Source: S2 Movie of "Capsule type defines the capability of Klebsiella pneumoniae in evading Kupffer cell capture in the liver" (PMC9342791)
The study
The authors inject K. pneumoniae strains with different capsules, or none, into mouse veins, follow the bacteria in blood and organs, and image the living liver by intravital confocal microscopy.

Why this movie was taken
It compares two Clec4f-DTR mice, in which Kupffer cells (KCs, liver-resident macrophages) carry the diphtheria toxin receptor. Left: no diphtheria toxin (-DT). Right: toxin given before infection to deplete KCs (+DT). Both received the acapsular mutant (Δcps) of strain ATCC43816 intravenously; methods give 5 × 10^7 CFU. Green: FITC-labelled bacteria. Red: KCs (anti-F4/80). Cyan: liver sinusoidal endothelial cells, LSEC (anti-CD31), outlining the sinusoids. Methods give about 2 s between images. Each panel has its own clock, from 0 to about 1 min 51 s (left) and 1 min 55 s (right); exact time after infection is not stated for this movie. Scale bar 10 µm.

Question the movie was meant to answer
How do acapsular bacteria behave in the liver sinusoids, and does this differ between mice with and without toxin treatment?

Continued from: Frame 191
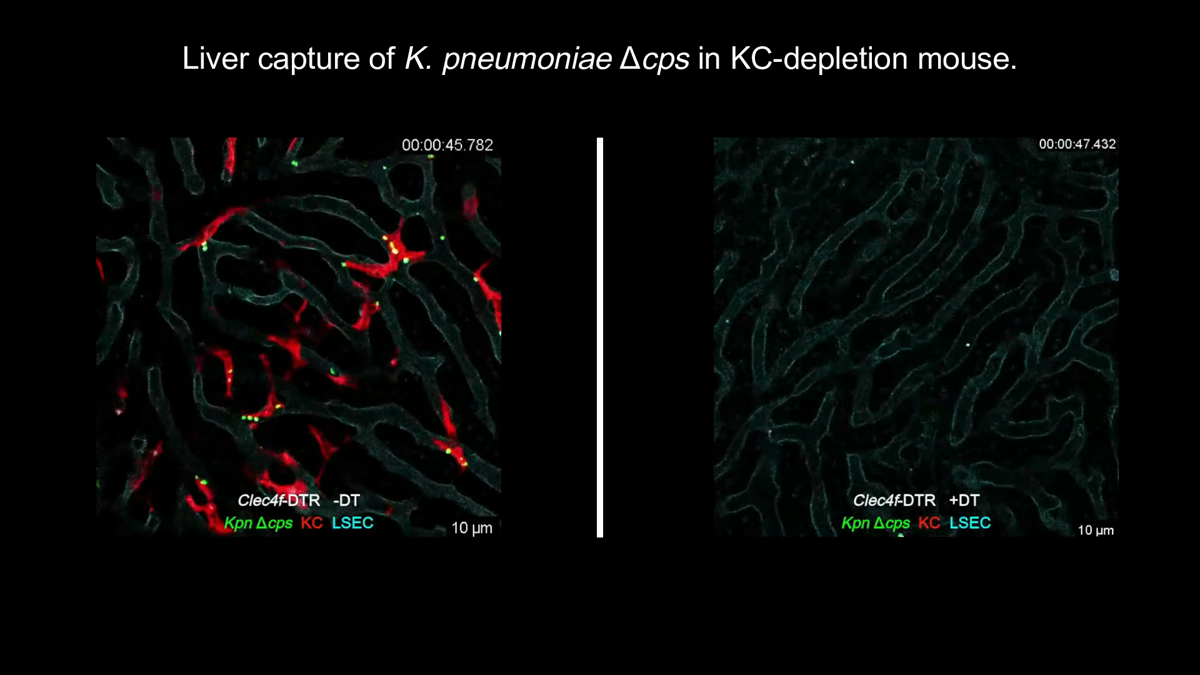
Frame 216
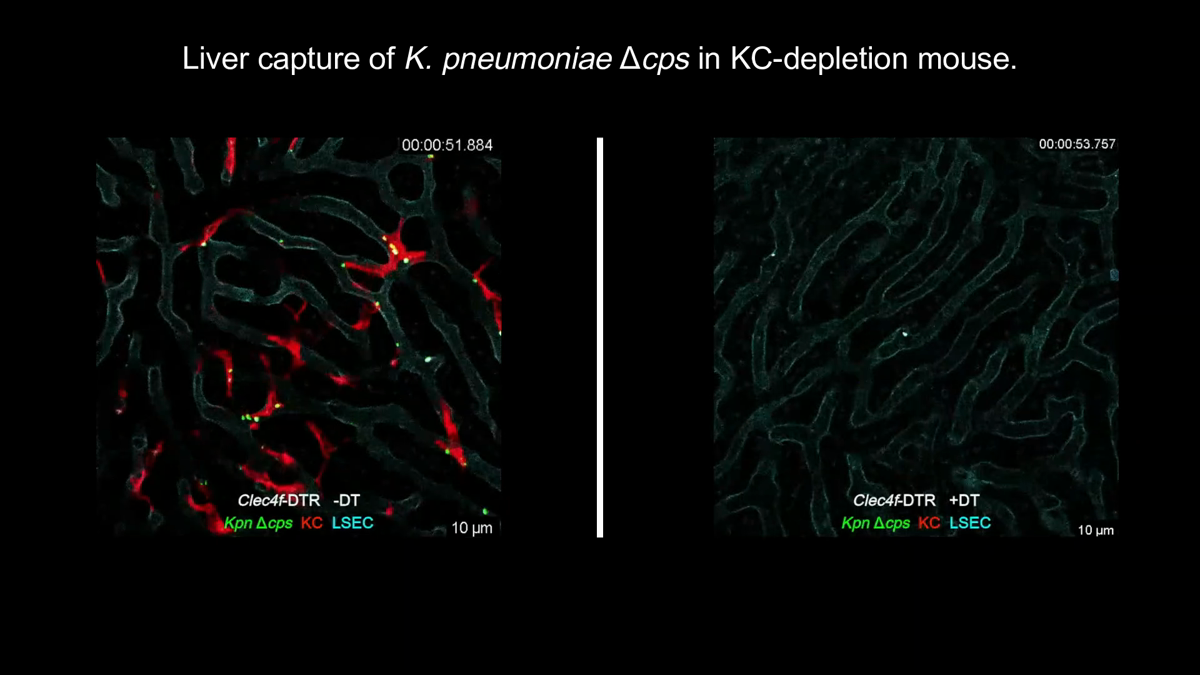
Kupffer cells in the untreated mouse have turned one of the two contacts left uncertain at 45.8 s into a lasting hold. The bacterium at the tip of the large branched cell's long process stays through 51.9 s, as does the one on the macrophage just below, so even a thin process probably carries enough receptors to arrest a passing cell. The elongated macrophage near the junction drops back to one bacterium by 46.5 s, so its second contact was only passing. The older catch does not visibly move.

Small parts of macrophages may capture too. One bacterium stops at 48.8 s beside a tiny F4/80-positive spot in an otherwise bare sinusoid and keeps its place through 51.9 s, probably on a process lying mostly outside the imaged plane. Another appears at 50.4 s at the edge of a faint F4/80 patch in the sinusoid above the junction. Another lingers in a curved sinusoid at 46.5 to 47.3 s, then appears about three vessel widths farther along at 48.1 s, while other free bacteria change place between images.

In the toxin-treated mouse, most bacteria appear at changing sites, and the two bright ones at 53.8 s are new. The slow creeper, almost still for half a minute, advances about two vessel widths between 51.4 and 53.8 s, a loosening of its weak contact that still leaves it well below the pace of blood.

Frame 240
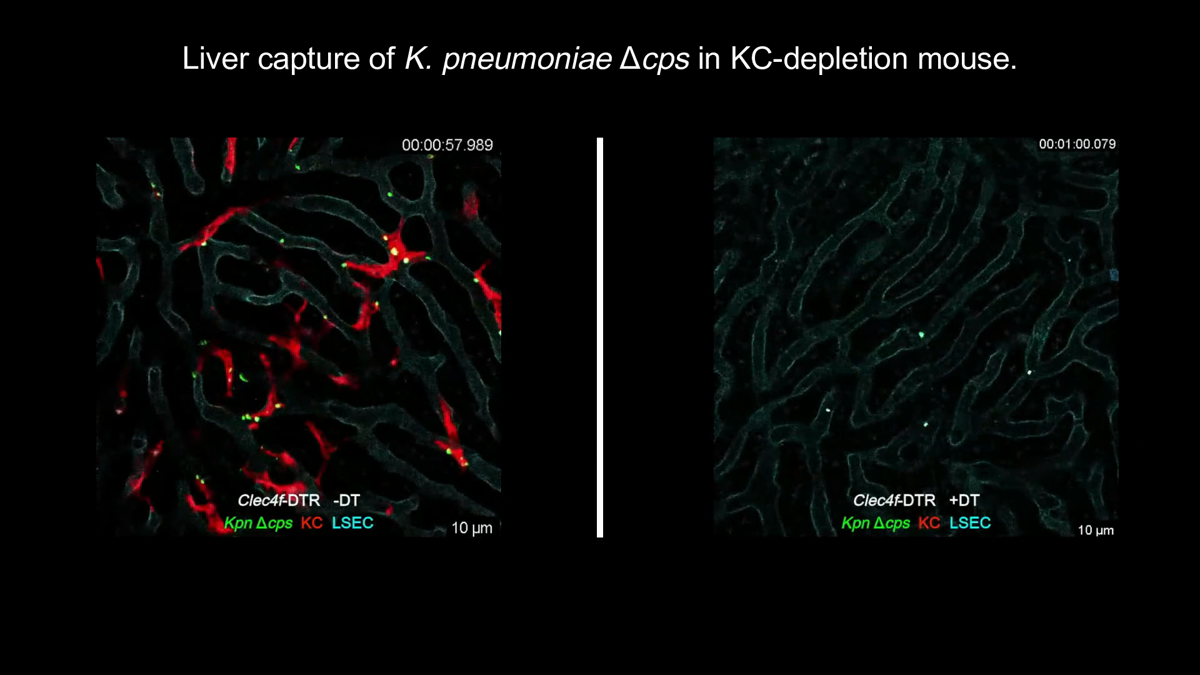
Kupffer cells in the untreated mouse hold what they have caught while delivery of bacteria thins, then rises in a new pulse. The one at the branched cell's process tip and the row on the small macrophage stay put. On the large branched cell itself, one of the four shifts against its neighbour between 54.9 and 56.5 s and forms a tight pair with it, while the other two do not move. This could be dragging by the macrophage surface or early uptake. The faint F4/80 patch in the sinusoid above the junction shows two points of bacterial signal by 54.9 s, fading in and out with focus.

At the start, a bright bacterium or small cluster travels about three vessel widths down a macrophage-free sinusoid within 0.8 s and is then gone, a pace that fits transport by blood. One bacterium in the curved sinusoid moves only a short way between 54.9 and 55.7 s, then stops just short of a macrophage and is still there at 58.0 s; faint F4/80 nearby suggests it met a thin process. The bacterium beside the tiny F4/80 spot has now held for about 9 s. By 58.0 s several free bacteria appear at once, one smeared by its own motion.

In the toxin-treated mouse, several also arrive together at 60.1 s, but earlier ones have left. The slow creeper has stopped again and holds from about 53.8 to 59.3 s.

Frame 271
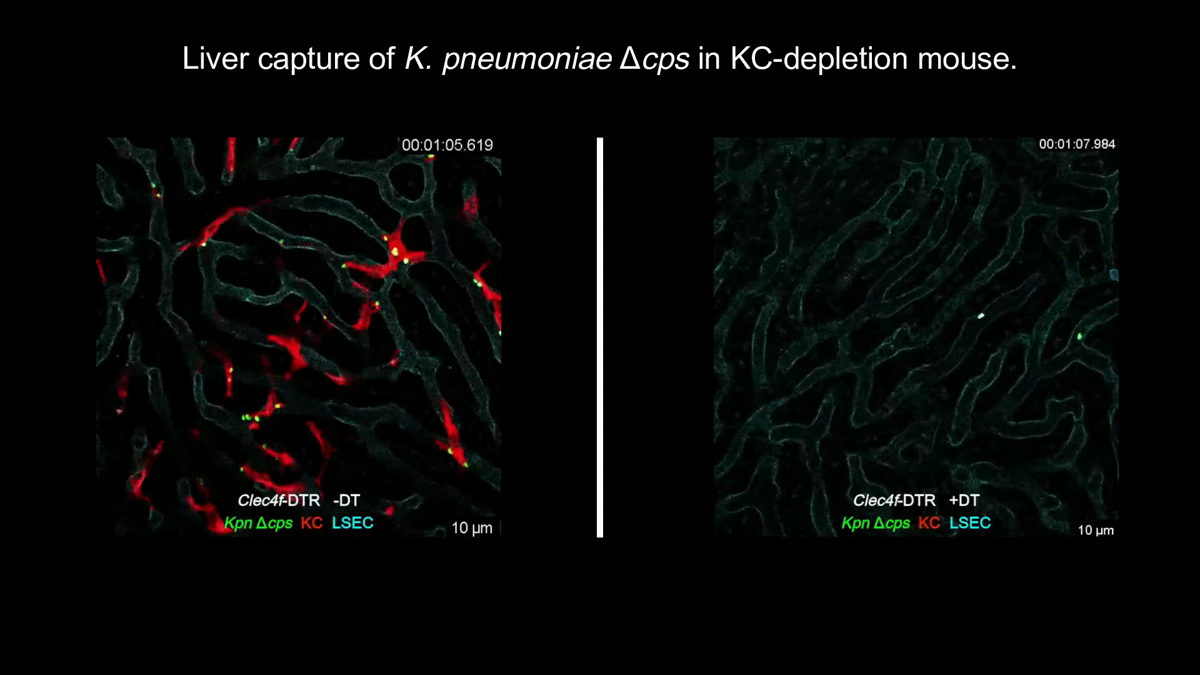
Kupffer cells in the untreated mouse let most of the new pulse slip past but add firmly to their catch at one site. The macrophage at the far right goes from one bacterium to two by 62.6 s and keeps both. At the tip of the branched cell's long process, a second bacterium lies against the one already held at 61.0 s, then is gone, while the older one stays, as do the row of three plus one. Few free bacteria remain by 65.6 s. The one beside the tiny F4/80 spot has now held for about 17 s. The one in the curved sinusoid also stays, dimming only slightly in a focal shift at 65.6 s; F4/80 signal comes into view directly beside it from about 62 s, so a Kupffer cell process probably holds it.

In the toxin-treated mouse, the slow creeper leaves along its sinusoid and is out of view by 64.1 s, about 42 s after it appeared, so its contact never became firm. Another bacterium holds near one site from 61.7 to 68.0 s, even as neighbours leave and a large rounded body, perhaps a leukocyte, comes up the vessel at 63.2 s and lies close beside it at 64.0 s. A second appears to advance, then stop at 66.4 s. Endothelial adhesion or local narrowing could explain both.

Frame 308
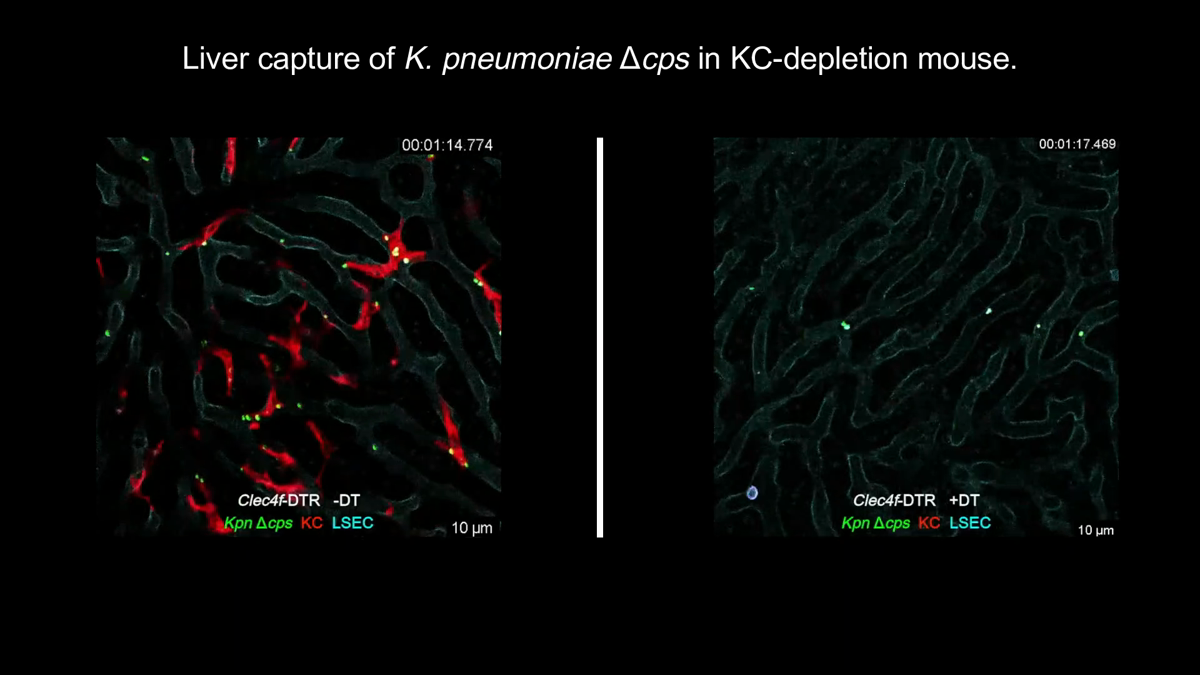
Kupffer cells in the untreated mouse keep a firm grip on their catch, but gain little as free bacteria pass. The one at the branched cell's process tip, the one in the curved sinusoid, the pair on the far-right macrophage and the row on the small one all stay put. On the large branched cell all four remain, and the tight pair on its body slowly turns, which fits movement with the macrophage membrane or early uptake. Two bacteria seen in sinusoids at 68.7 s are gone by 70.2 s, and several more are in the vessels by 74.8 s, without a clear new lasting capture. The one beside the tiny F4/80 spot has lasted about 26 s, favouring a stable hold by a partly hidden process.

In the toxin-treated mouse, both bacteria present at 68.0 s remain at 77.5 s; one first shifts under a vessel width, then holds. A third appears to creep along a nearby sinusoid from 72.7 s in shrinking steps, suggesting sluggish flow or weak wall contact. A few bacteria therefore lodge without visible Kupffer cells, though most, including a close pair carried about two vessel widths per image at 75.9 to 77.5 s, keep moving.

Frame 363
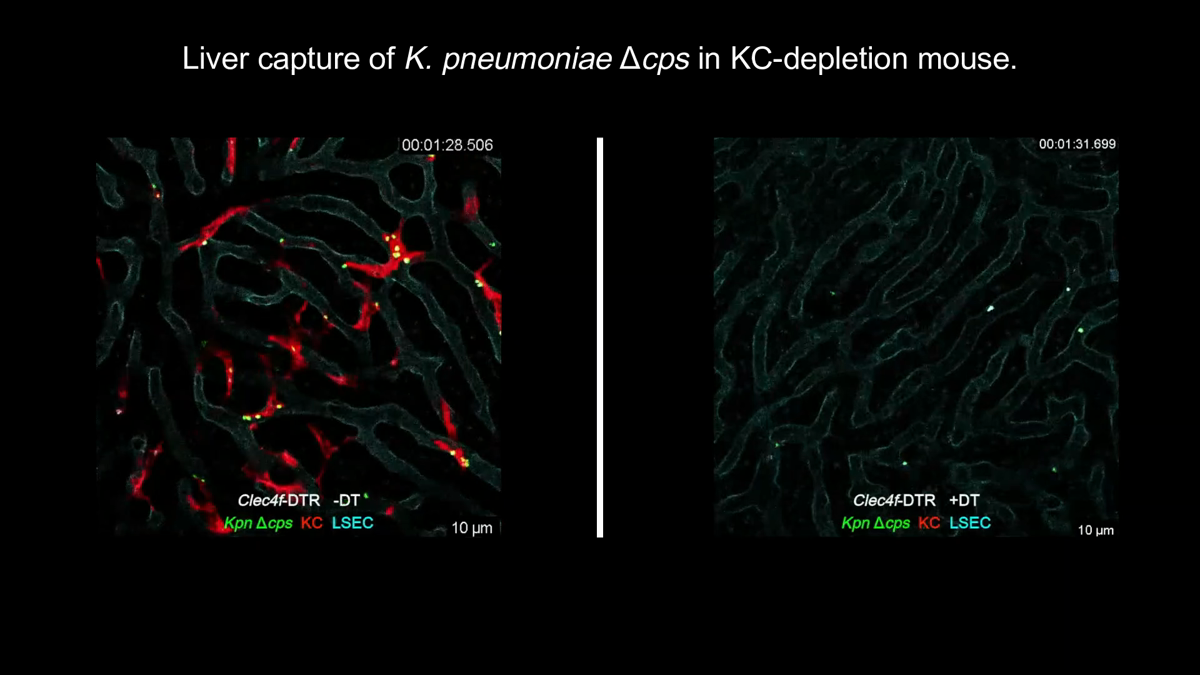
Kupffer cells in the untreated mouse gain bacteria again, though one gain may not have lasted. The elongated macrophage at lower right holds an extra bacterium near its tip from 81.6 s to the end, and the large branched cell goes from four to five by 85.5 s. At the small branch macrophage, one or more bacteria join the row by 77.1 s but are not evident at 88.5 s, so they were probably loosely bound or lost from focus. A bright clump, probably several bacteria together, crosses the field in three successive images from 86.2 to 87.7 s, at about six or seven vessel widths per image. It runs past the central Kupffer cell without stopping, so fast transit can defeat capture. The bacterium beside the tiny F4/80 spot has now held for about 40 s.

In the toxin-treated mouse, the two lodged bacteria stay. The third, creeping one moves nearly three more vessel widths along its sinusoid, then holds from 79.8 to 91.7 s, a slowing that ended in arrest. A rounded body, perhaps a leukocyte, comes up the vessel at 86.2 s, lies beside a lodged bacterium at 87.0 s and is gone by 87.8 s, leaving it in place, so this attachment is fairly firm. A fourth, smaller bacterium appears at 87.8 s and has barely shifted since. Most others still pass.

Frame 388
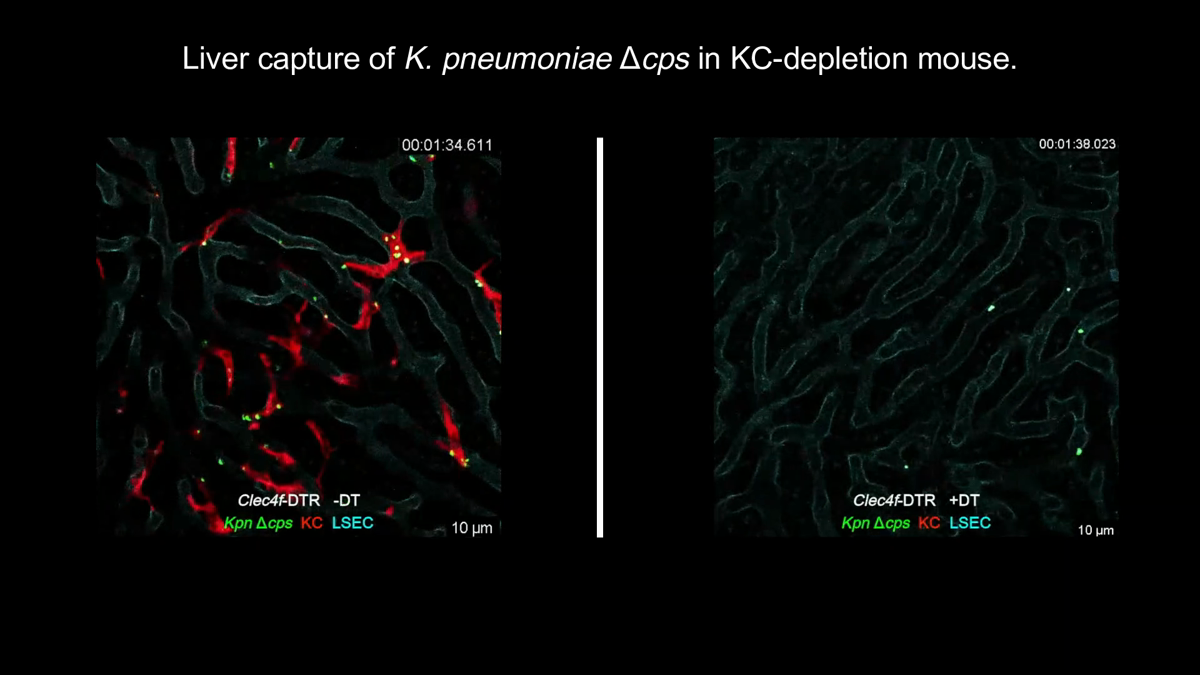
Acapsular bacteria are slowly collecting at a few sites in the toxin-treated liver despite the missing Kupffer cells. A bright bacterium, perhaps a pair, appears at 92.5 s, shifts a short way along its sinusoid, then stops and stays put from about 94.9 to 98.0 s. This looks like slowing followed by wall attachment, with endothelial binding or a narrow vessel both possible. With three longer-held bacteria and a fainter one that keeps its place throughout, five are now retained, while others vanish between images.

Kupffer cells in the untreated mouse keep their far larger catch, including five on the large branched cell. One bacterium on the central macrophage at 88.5 s is no longer evident at 89.3 s. The row on the small macrophage looks fuller by 91.6 s, though a focal shift makes a new capture uncertain. Another bacterium creeps about one vessel width along a sinusoid wall region from 90.0 to 93.1 s, suggesting weak contact or sluggish flow. A new pulse reaches several vessels from about 91.6 s. The bacterium beside the tiny F4/80 spot has held for about 46 s.

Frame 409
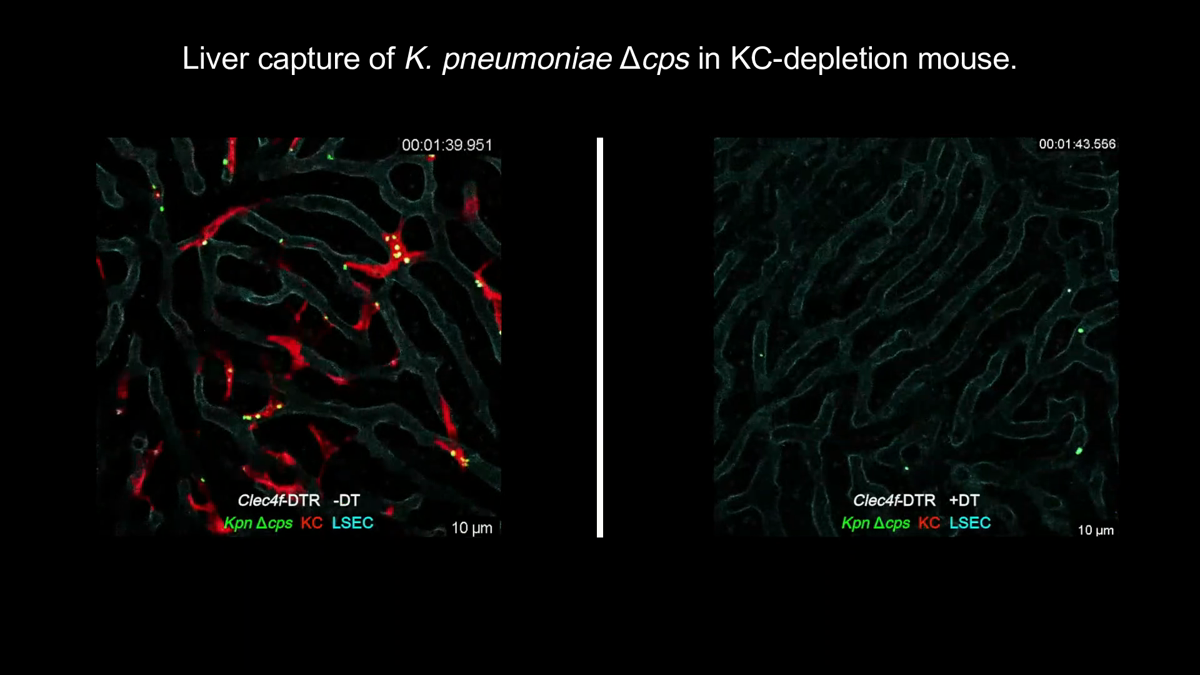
Attachment without Kupffer cells proves reversible again, even after a long hold. In the toxin-treated mouse, the bacterium that had stopped at 66.4 s stays put through 98.8 s, shifts a short way along its sinusoid by 99.6 s and is gone by 100.4 s. About half a minute at one site therefore did not make its hold permanent, which fits a lodged cell or a few weak contacts broken by flow. The bright arrival that stopped near 94.9 s stays, so four remain held, while another is carried through one long sinusoid in successive images from 101.2 to 102.8 s.

Kupffer cells in the untreated mouse keep their catch: five on the large branched cell, one at its process tip and the row on the small macrophage. Most of the new pulse passes, and one bacterium beside the far-right macrophage at 96.1 s is gone at the next image. A macrophage at the field's upper edge, however, catches a bacterium at 96.1 s and still holds it at 99.95 s. At 99.2 and 99.95 s a free bacterium moves up the sinusoid toward the small F4/80 patch above the junction, which already carries two points of bacterial signal. The row now overlaps F4/80 more, but a focal shift explains this without engulfment. The bacterium beside the tiny F4/80 spot has held for about 51 s.

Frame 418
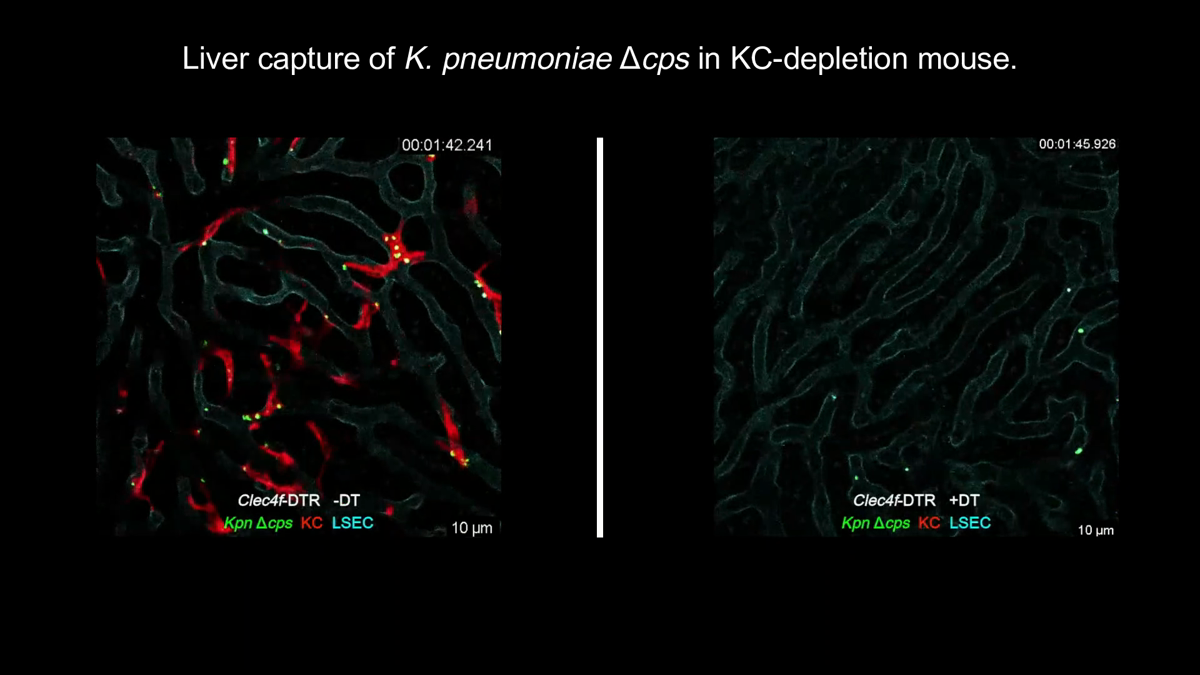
Flow is still supplying free acapsular bacteria in both mice, but lasting arrest remains mostly a Kupffer cell function. In the untreated mouse, the large branched cell keeps its five bacteria and the one at its process tip, the row on the small macrophage persists, and the macrophage at the upper edge keeps its new one. The bacterium that was approaching the small F4/80 patch is gone from the stream at 100.7 s, and extra bacterial signal sits against that patch from the same image through 102.2 s. This looks like one fresh capture, beside the two points already held there. The bacterium beside the tiny F4/80 spot has held for about 53 s, and a brighter one appears just along the same sinusoid at 102.2 s, too briefly to tell passing from arrest. Macrophage outlines and new points elsewhere in that image change with focus, so they are not counted as captures.

In the toxin-treated mouse, the same four bacteria stay lodged. Others change site from image to image, one smeared at 105.1 s probably by its own motion, so none adds to the retained few.

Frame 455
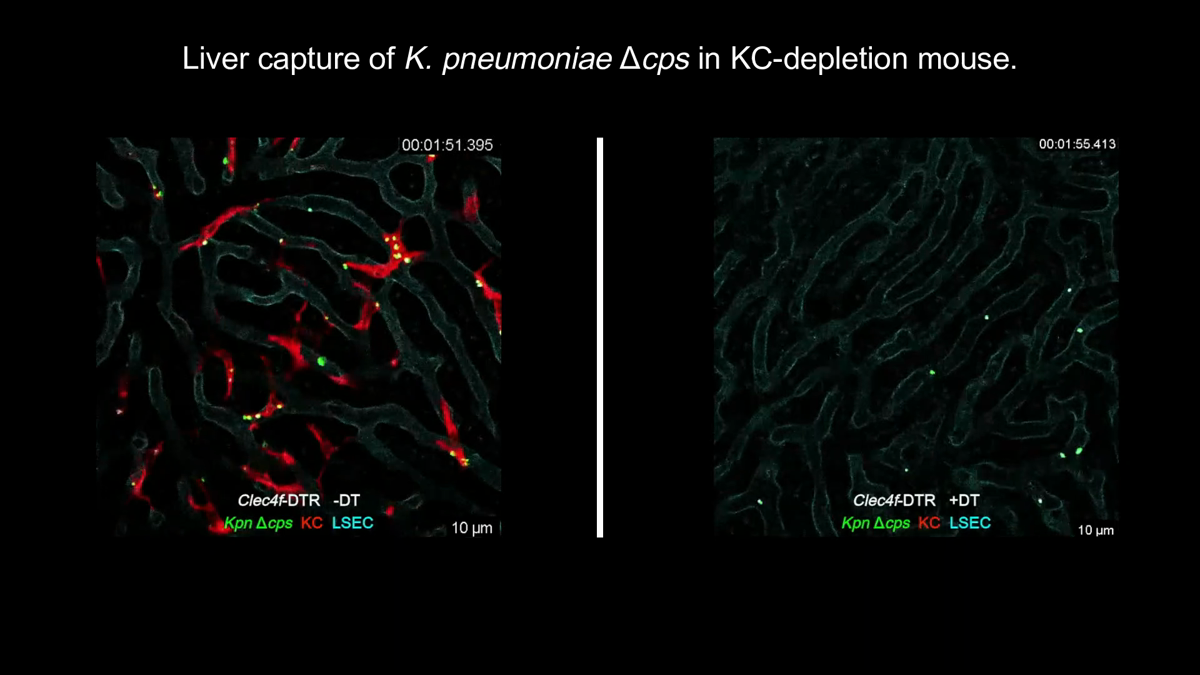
Kupffer cells in the untreated mouse end the recording with their catch intact while blood keeps delivering bacteria. The large branched cell keeps its five and the one at its process tip, the row on the small macrophage persists, and the upper macrophage holds its one. The small F4/80 patch still holds its fresh capture beside the earlier two. The brighter bacterium seen at 102.2 s is gone by 103.0 s, so it was passing. The one beside the tiny F4/80 spot has held for about 62 s; that F4/80 signal strengthens as focus shifts, which favours a partly hidden Kupffer process, though endothelial binding remains possible. An irregular clump is seen once at 103.0 s. A large round body, perhaps a bacterial cluster or a leukocyte carrying bacteria, passes along one sinusoid from 110.6 to 111.4 s, reaching the central Kupffer cell.

In the toxin-treated mouse, the same four stay lodged. Delivery is sparse until several bacteria arrive together at 115.4 s, too late to judge arrest. By the end about two dozen bacteria are held in the untreated field, nearly all touching or close to F4/80 signal, against four here. Kupffer cells therefore account for most lasting capture, but engulfment was never resolved.

